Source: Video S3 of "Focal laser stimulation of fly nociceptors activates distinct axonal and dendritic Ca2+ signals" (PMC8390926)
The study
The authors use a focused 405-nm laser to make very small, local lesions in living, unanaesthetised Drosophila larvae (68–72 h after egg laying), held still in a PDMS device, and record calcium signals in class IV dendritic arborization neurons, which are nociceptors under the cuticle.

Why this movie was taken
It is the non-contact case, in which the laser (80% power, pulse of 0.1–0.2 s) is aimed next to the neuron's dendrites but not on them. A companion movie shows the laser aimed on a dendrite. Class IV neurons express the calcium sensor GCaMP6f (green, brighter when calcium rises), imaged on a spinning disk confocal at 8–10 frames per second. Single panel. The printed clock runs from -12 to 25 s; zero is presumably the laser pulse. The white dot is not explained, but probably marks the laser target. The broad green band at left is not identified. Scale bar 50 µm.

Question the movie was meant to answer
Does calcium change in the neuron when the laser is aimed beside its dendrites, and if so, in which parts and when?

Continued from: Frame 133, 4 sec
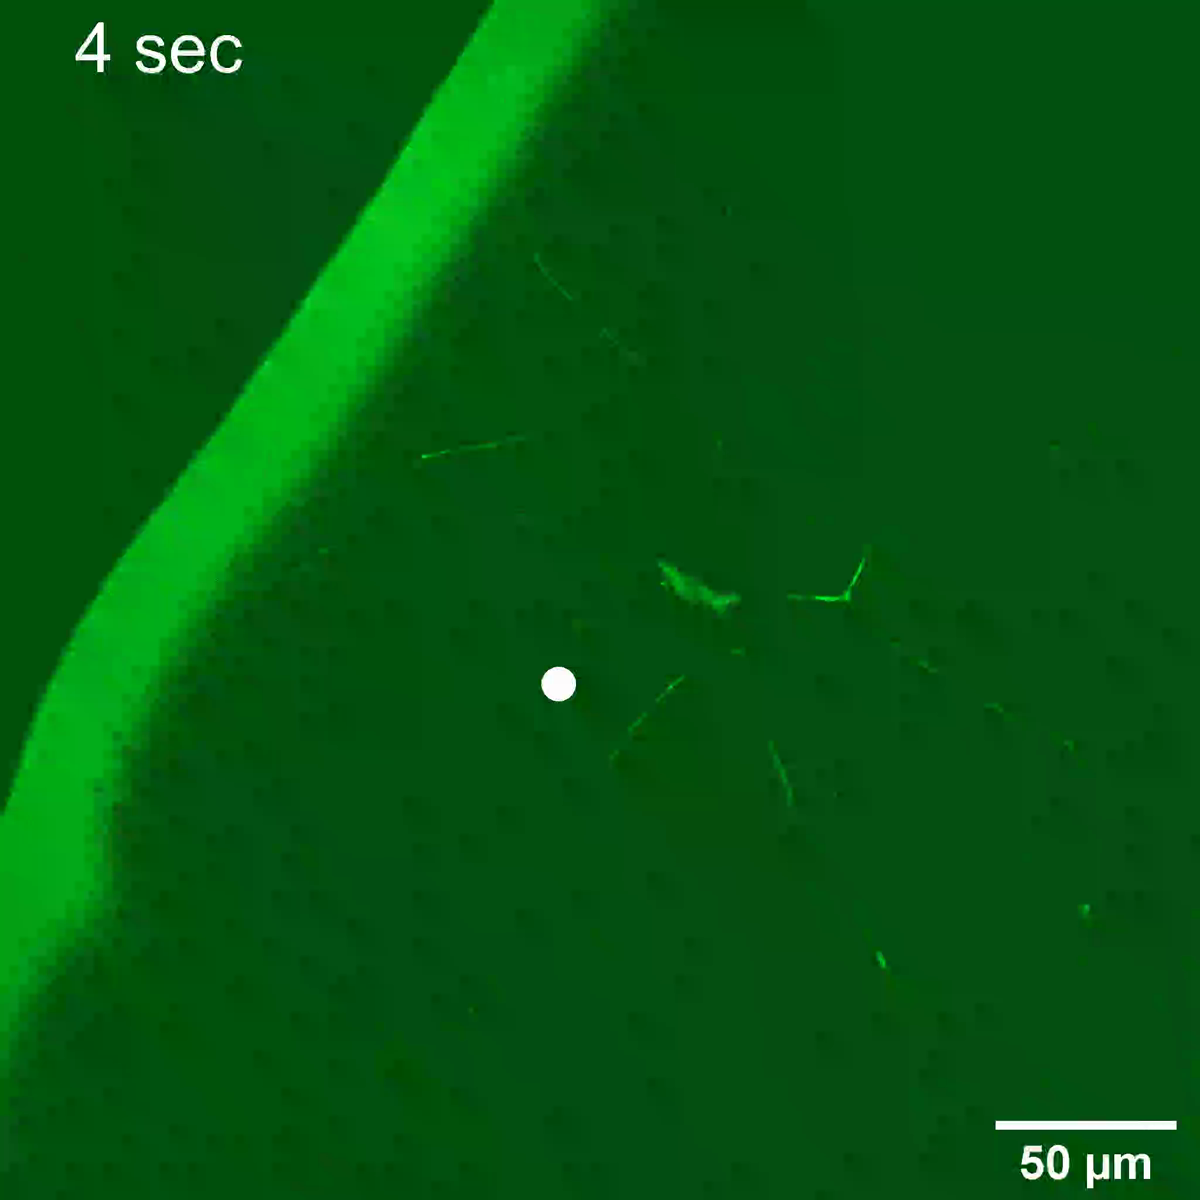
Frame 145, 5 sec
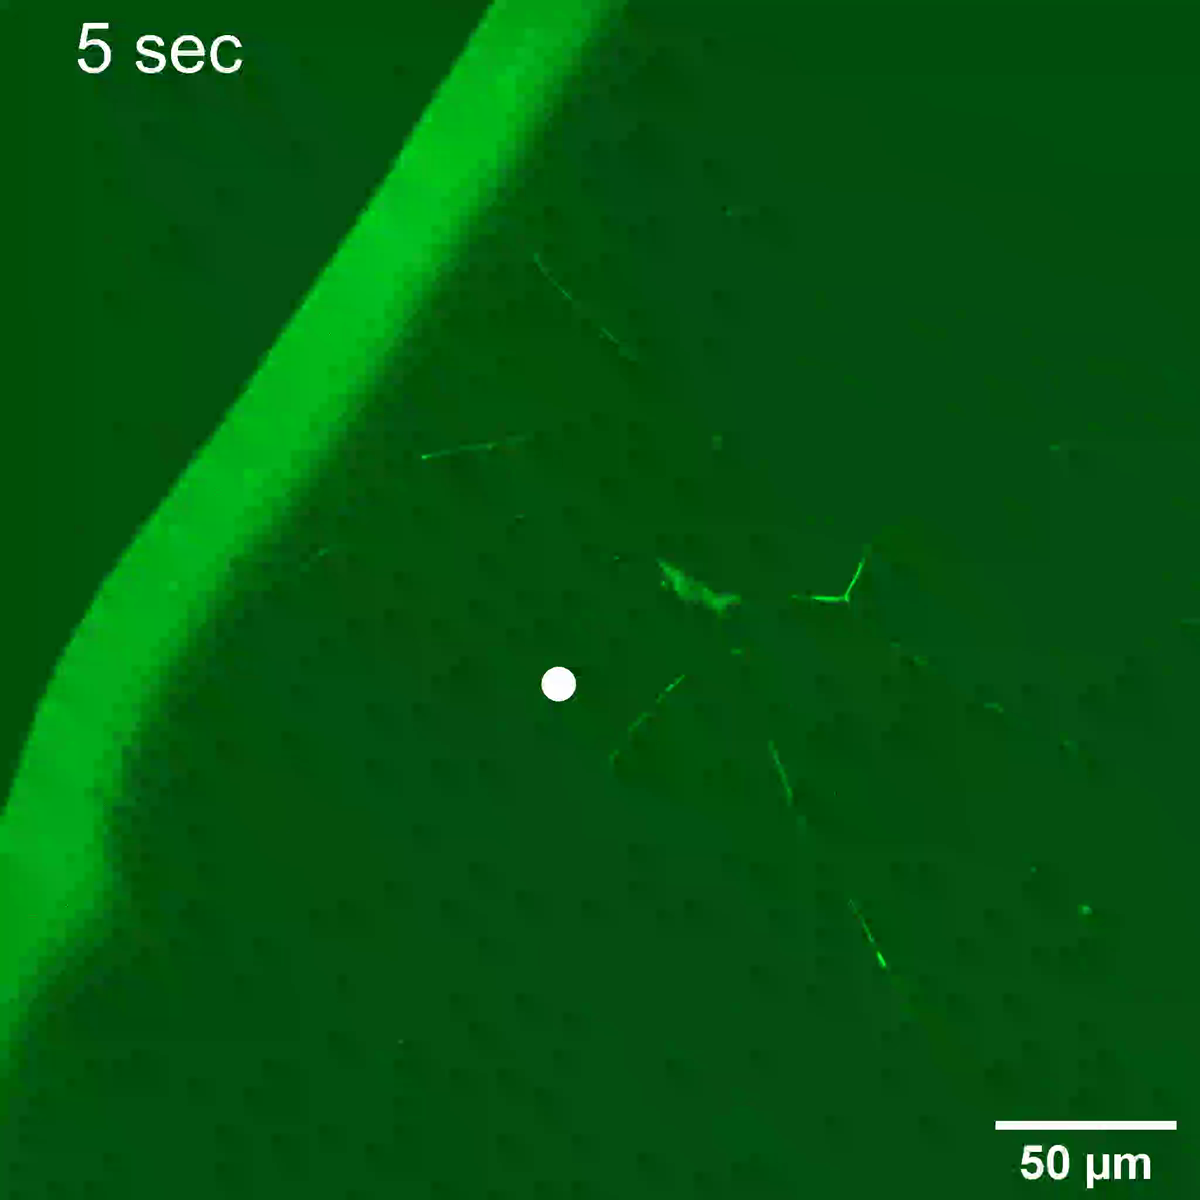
The probable axon brightens again about five seconds after the pulse, to roughly twice its clearest resting level and about half its earlier peak, while the soma and dendrites still show no clear rise. This could be a second, smaller bout of firing. It could also be the same slow decay, with the dip at 4 s exaggerated by compression, since fine branches near the bright band sharpen at the same time. Either way, the axon has not settled five seconds after a pulse lasting a fraction of a second.

The dendrite about 25 µm from the dot looks patchier but keeps its course. It looked much the same before the pulse, so this is not evidence of injury beading.

The skin may be part of the response. In other work, wounded fly epidermis carries calcium waves between neighbouring cells within seconds to minutes, and stimulating epidermal cells alone activates class IV neurons (PMC12068870). Such a wave would be invisible here if, as the background implies, only class IV neurons carry the sensor. A skin-derived signal could prolong firing, but nothing in this movie separates it from slow recovery of the neuron itself.

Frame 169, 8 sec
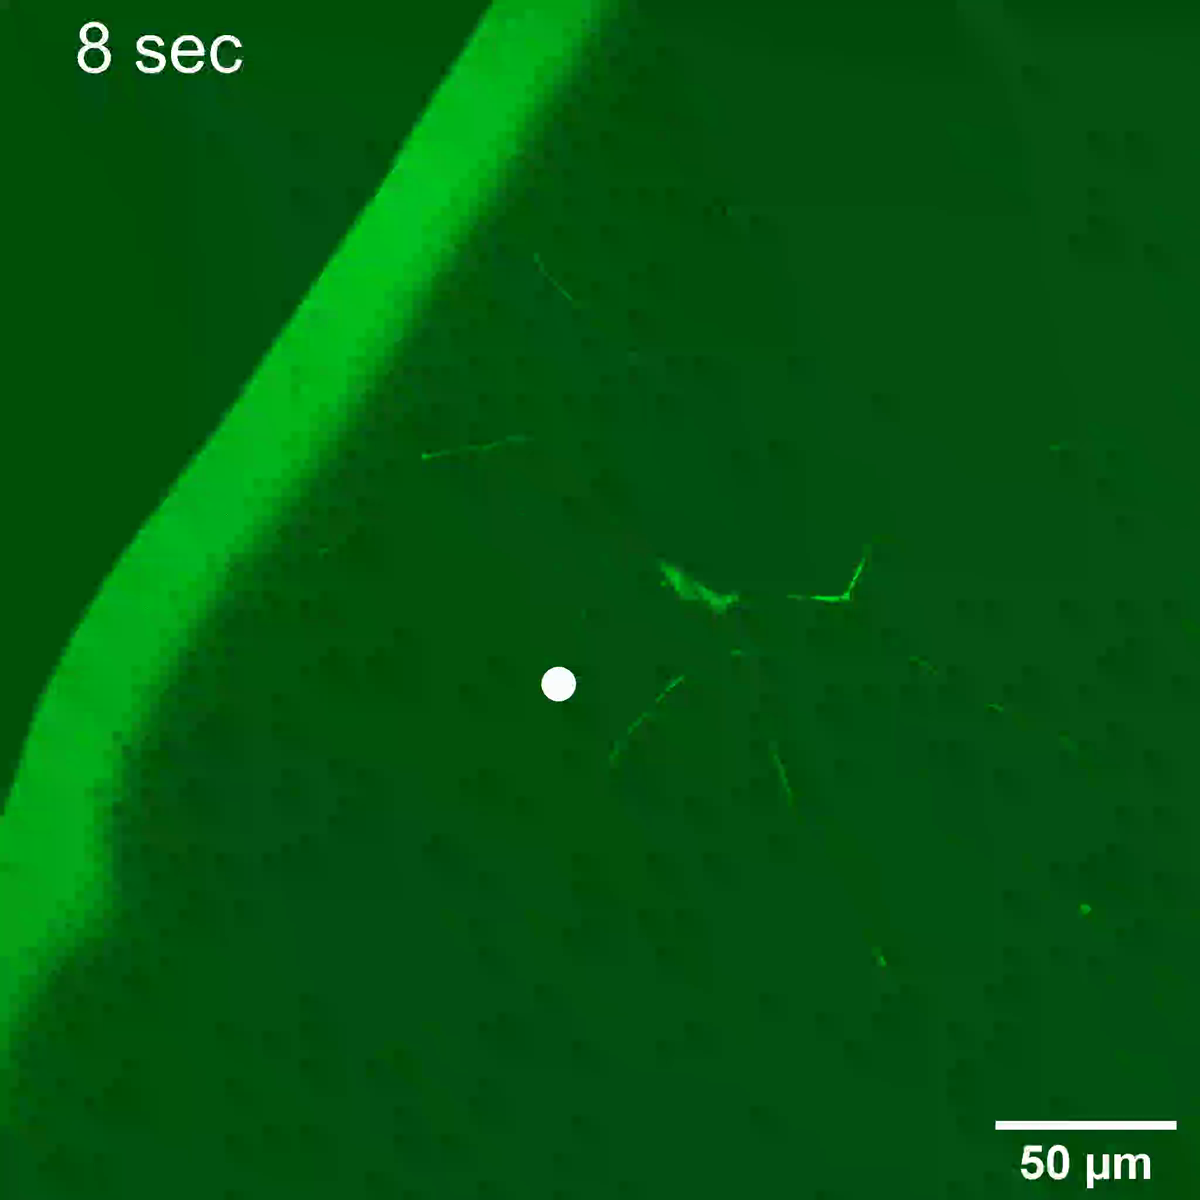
The nociceptor's axonal calcium returns to rest by about eight seconds after the pulse. The far stretch of the probable axon stays raised until about 7 s, then shrinks to a faint tip. It fades in steps as the background is redrawn, so the exact time course is uncertain. The soma and thick forked dendrite show no rise, and the dendrite about 25 µm from the dot keeps its course.

The quiet soma suggests that the pulse did not tear a major dendrite. In other work on class IV neurons, cutting a dendrite near the soma with a laser raised somatic GCaMP6f four- to fivefold within 10–15 s, largely through voltage-gated channels. Violent cuts beside a dendrite also raised the neuron's calcium, whereas gentle ones did not (PMC11379402). Here the soma has not started such a climb, although injury to a remote fine branch could give too small a signal to detect.

The recovery of the axon points the same way: the response was transient, as expected of a burst of firing, rather than the prolonged calcium load of a broken membrane.

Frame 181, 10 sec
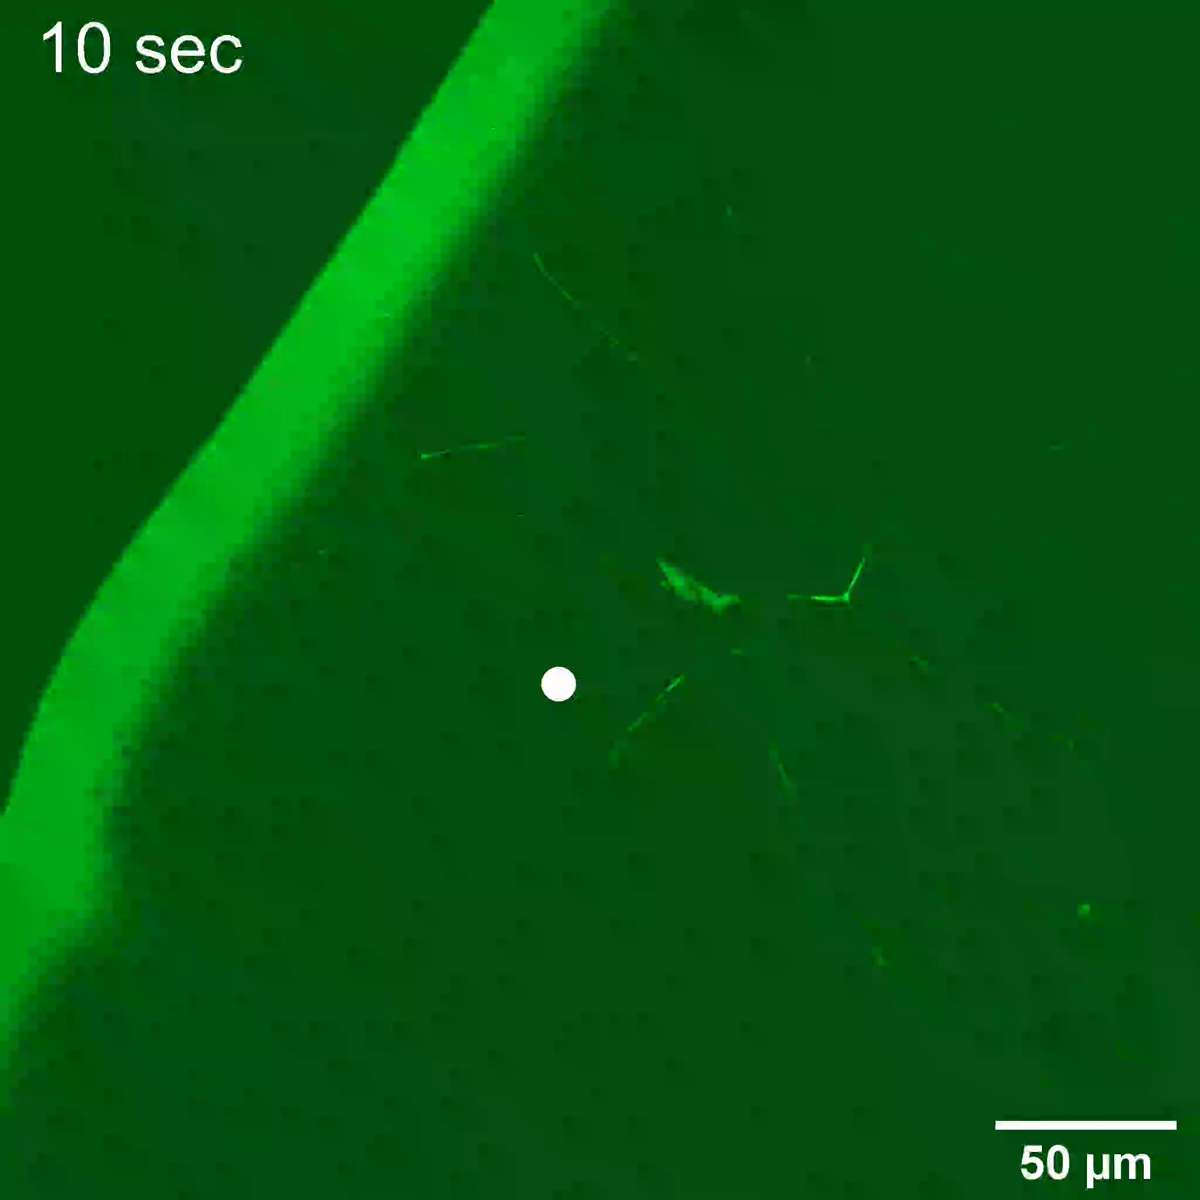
The nociceptor is quiet throughout at ten seconds after the pulse. The probable axon is back to the faint level seen before the laser fired. GCaMP6f holds in the soma and thick forked dendrite, and the dendrite about 25 µm from the dot keeps its brightness and course, so neither a sustained calcium rise nor spreading injury is evident. A transient lasting only a fraction of a second could still be missed.

A dendrite about 100 µm from the dot, beside the bright band, can now be followed some 25 µm farther toward the soma. Growth is far too slow to explain this, and a calcium rise is unlikely because background texture is redrawn at the same moment.

The silent dendrites do not mean that this neuron is unable to respond there. In the companion recording, what appears to be the same cell, hit on a dendrite, keeps strongly raised calcium in its dendrites and axon at this time. The off-target pulse therefore probably delivered too little to the dendrites to open their calcium channels widely, yet enough to excite the axon briefly.

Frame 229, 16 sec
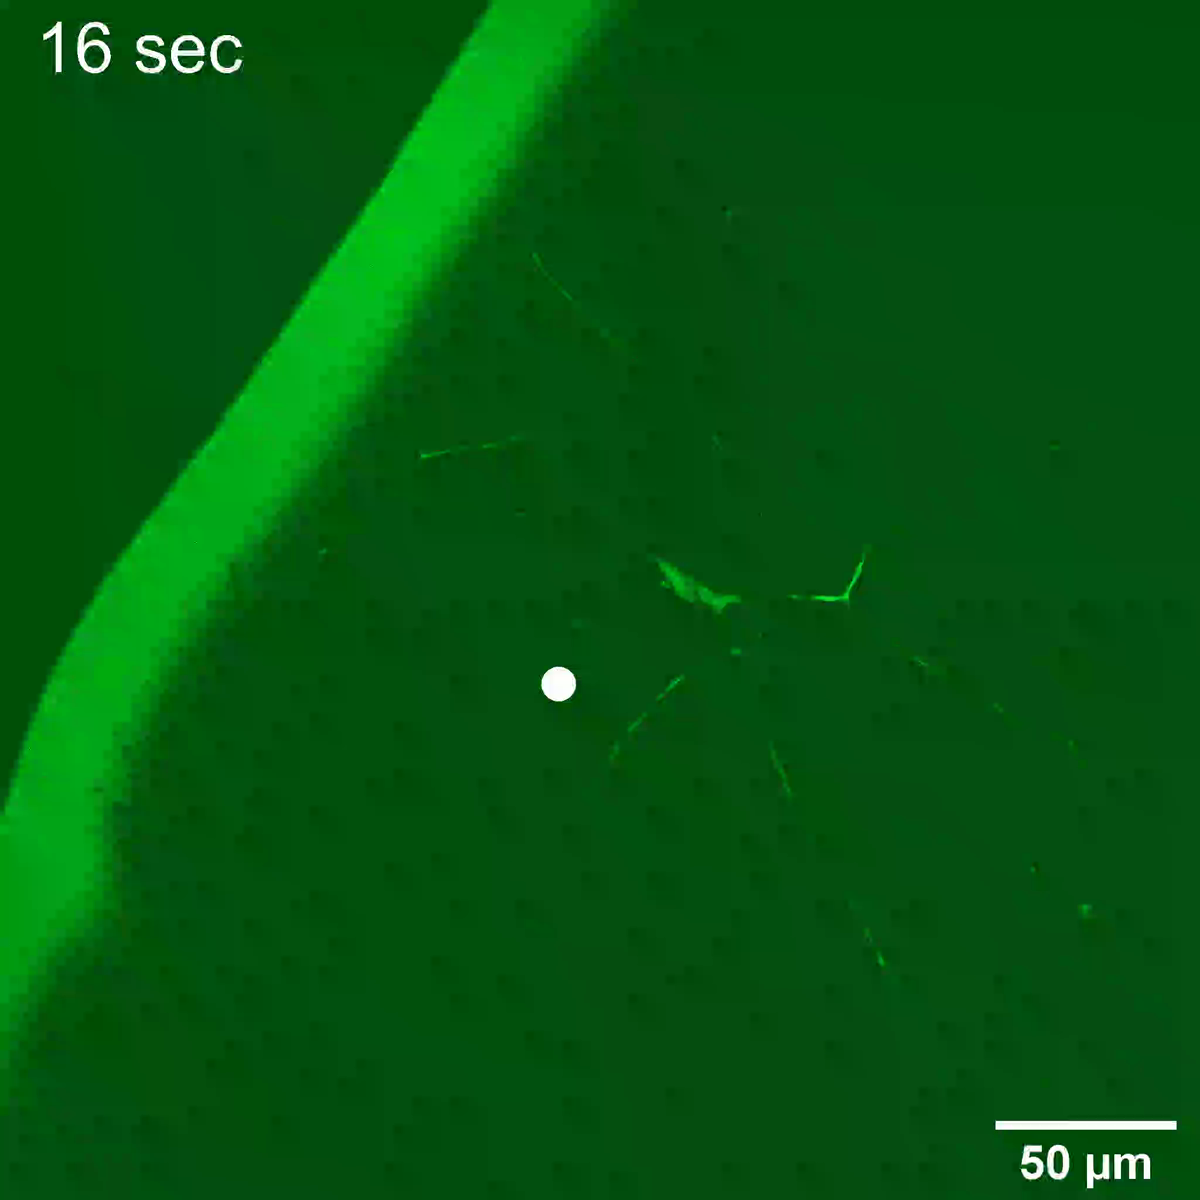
The nociceptor remains near rest to sixteen seconds after the pulse, with no second wave of calcium. GCaMP6f holds near its earlier level in the soma and thick forked dendrite, and no signal spreads from the dendrite nearest the dot, which keeps its course. The far end of the probable axon becomes slightly clearer at 16 s, as does that dendrite, but it stays within the resting range seen before the pulse. I see no clear delayed response to cues from injured skin, though a few spontaneous spikes could go unnoticed.

The separation between compartments fits the study's account of non-contact stimulation, in which calcium responds in the axon only. Dendritic calcium is probably limited by high-threshold channels that a weak input does not open, whereas spikes, once triggered, carry enough depolarisation to admit calcium along the axon. That mechanism comes from other work on heat and light in these cells (PMC4786431) and is not tested here. What the movie supports is that any stray light, heat or damage was too weak to drive large calcium entry in the dendrites, which remain intact where visible.

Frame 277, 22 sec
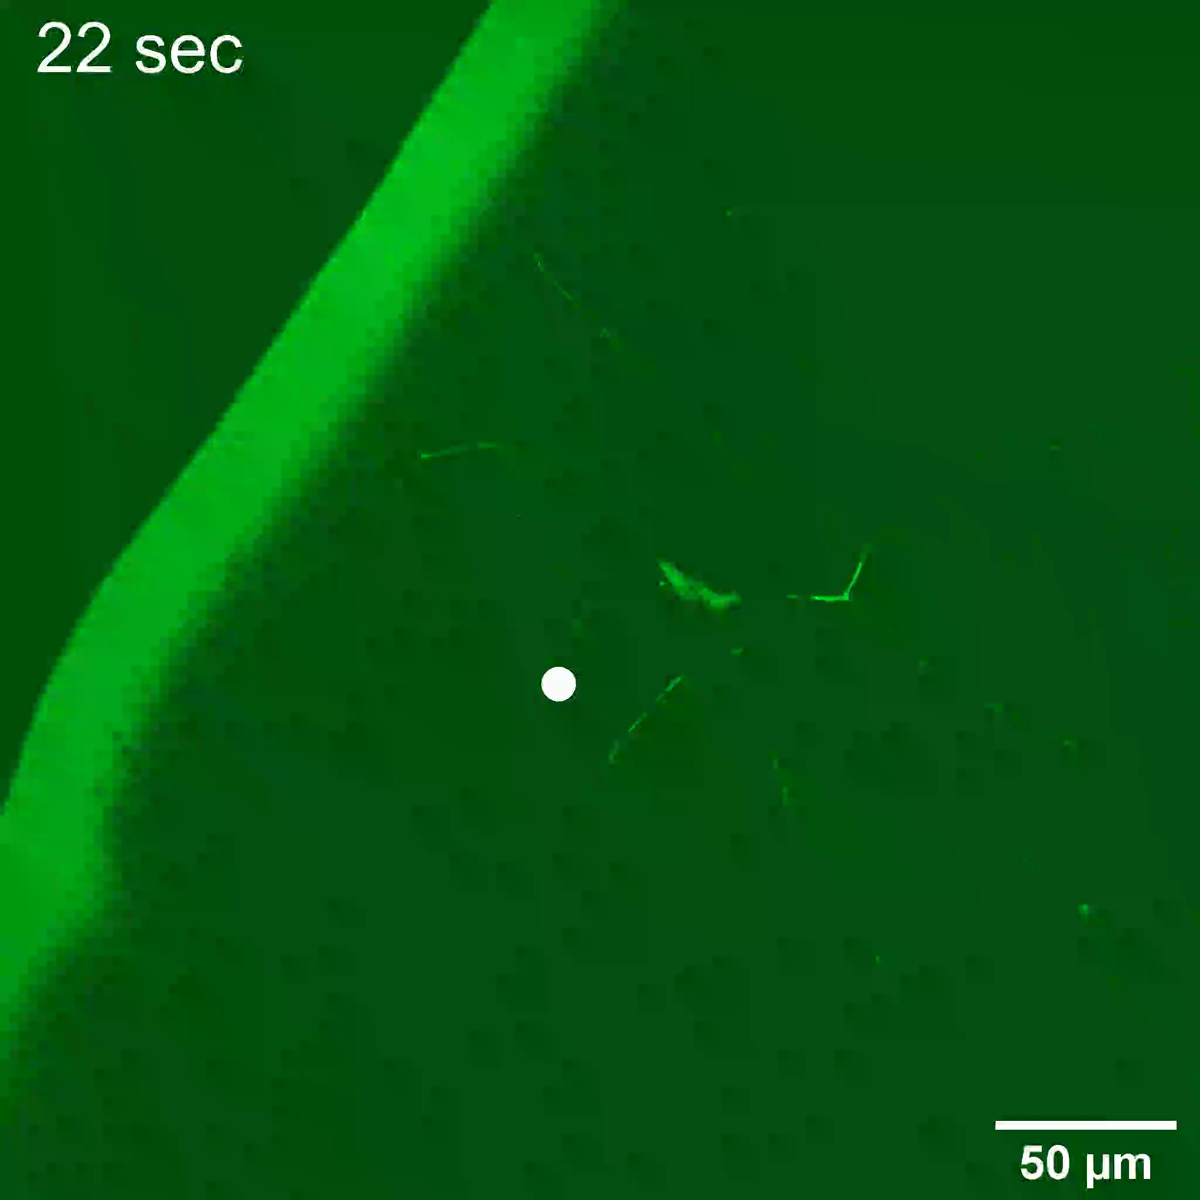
The nociceptor remains without a clear response in its soma and dendrites through twenty-two seconds after the pulse. GCaMP6f holds near its earlier level in the soma and thick forked dendrite, and the dendrite about 25 µm from the dot keeps its course, with no signal spreading from it.

The far stretch of the probable axon stands out again at about 18 s and is nearly gone a second later. It reaches only the level of the clearest resting frames, less than a third of its peak after the pulse, and other branches on that side of the soma thin at the same step. Compression is therefore the likelier cause, although a few spontaneous spikes cannot be excluded. Degeneration is unlikely, since it takes hours and the branches nearest the target persist.

A wound that kept leaking calcium into the dendrites, or a slow epidermal signal that opened their calcium channels strongly, should probably have raised the somatic signal by now. The dendrites therefore probably escaped serious damage, while a weak local response remains possible.

